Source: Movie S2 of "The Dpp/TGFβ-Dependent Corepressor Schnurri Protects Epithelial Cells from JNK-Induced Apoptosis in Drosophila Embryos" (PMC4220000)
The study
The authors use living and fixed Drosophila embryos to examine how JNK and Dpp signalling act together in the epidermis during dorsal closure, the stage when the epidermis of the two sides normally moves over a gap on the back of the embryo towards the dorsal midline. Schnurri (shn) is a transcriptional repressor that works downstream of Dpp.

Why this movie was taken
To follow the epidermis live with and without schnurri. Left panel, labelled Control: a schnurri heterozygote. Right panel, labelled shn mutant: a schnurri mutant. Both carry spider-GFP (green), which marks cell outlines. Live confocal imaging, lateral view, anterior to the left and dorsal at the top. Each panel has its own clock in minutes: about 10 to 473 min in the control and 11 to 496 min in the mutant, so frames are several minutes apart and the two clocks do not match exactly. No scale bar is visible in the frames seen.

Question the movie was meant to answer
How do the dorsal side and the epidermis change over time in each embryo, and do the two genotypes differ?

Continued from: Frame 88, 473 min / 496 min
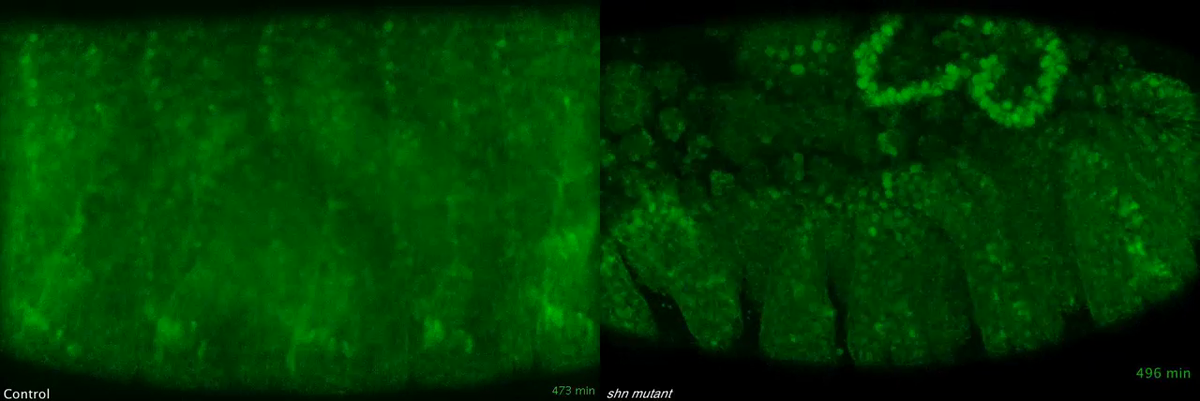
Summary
During dorsal closure, the amnioserosa, the leading-edge actomyosin cable and flank-cell stretching normally act together. JNK switches on dpp at the leading edge, and Dpp signals to the flank, where Schnurri supplies transcriptional repression.

The control closes. It first rolls so that a broad strip of probable amnioserosa is in view; from 106 to 212 min its epidermal front then rises over that strip while the ventral flank moves slightly the other way or stays put, so this is real advance. The posterior rim moves anteriorly, and by 212–234 min segmented epidermis forms the dorsal outline. In the mutant, the tissue in the gap, probably amnioserosa, separates from the epidermis from 16 min, withdraws by 39 min and is gone by 61 min. The flank stays cohesive and its border smooths, but its dorsal shift up to 189 min is shared by cells throughout most of the flank and is therefore mostly rolling. From 189 to 284 min flank and border roll back together, by roughly 50–60° if the embryo is near-cylindrical, exposing a back without a covering sheet. After 284 min uneven movement shows local deformation or tilt. Vacuolated cells and gut-like walls occupy the gap, ventral clefts divide the flank into lobes from about 379 min, and the back remains open at 496 min.

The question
The movie answers this largely. The genotypes differ: the control front crosses the visible part of the gap in about 106 min, while the mutant loses its covering (16–61 min), shows no advance of its border relative to the flank, and still has an open back at 496 min. Schnurri therefore appears to be needed for closure, and the amnioserosa–epidermis junction is the first visible weak point. Similar detachment occurs in JNK-kinase and integrin mutants (PMC10803605). The midline seam of the control lies beyond this view. One embryo per genotype, possibly at different stages, and an outline marker cannot show how JNK and Dpp interact, or whether adhesion, tension or leading-edge cell survival fails first.

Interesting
1. The mutant border becomes smooth and line-edged without amnioserosa (111–345 min). Residual cable tension could round it without closing the gap; in integrin mutants the cable does persist after detachment (PMC10803605). Confidence is moderate to low, since a curled rim looks similar. Test: image myosin and measure recoil after laser cuts along the edge.

2. Rounded cells line up beneath the border (345 min) and persist as a broader cluster. They could be heart-lineage cells, but dying epidermal cells are possible and Dpp normally promotes dorsal mesoderm fates. Confidence is low. Test: stain for Tinman, Mef2 and cleaved caspase, and locate the cells in depth.

3. Ventral clefts separate roughly segment-sized lobes by 496 min. Losing dorsal attachment might let segmental grooves contract excessively; general deterioration or surface curving out of focus could also contribute. Confidence is moderate that the flank deforms and low about the cause. Test: image the whole embryo by light sheet, cut the grooves with a laser, and compare with embryos whose amnioserosa has been ablated.

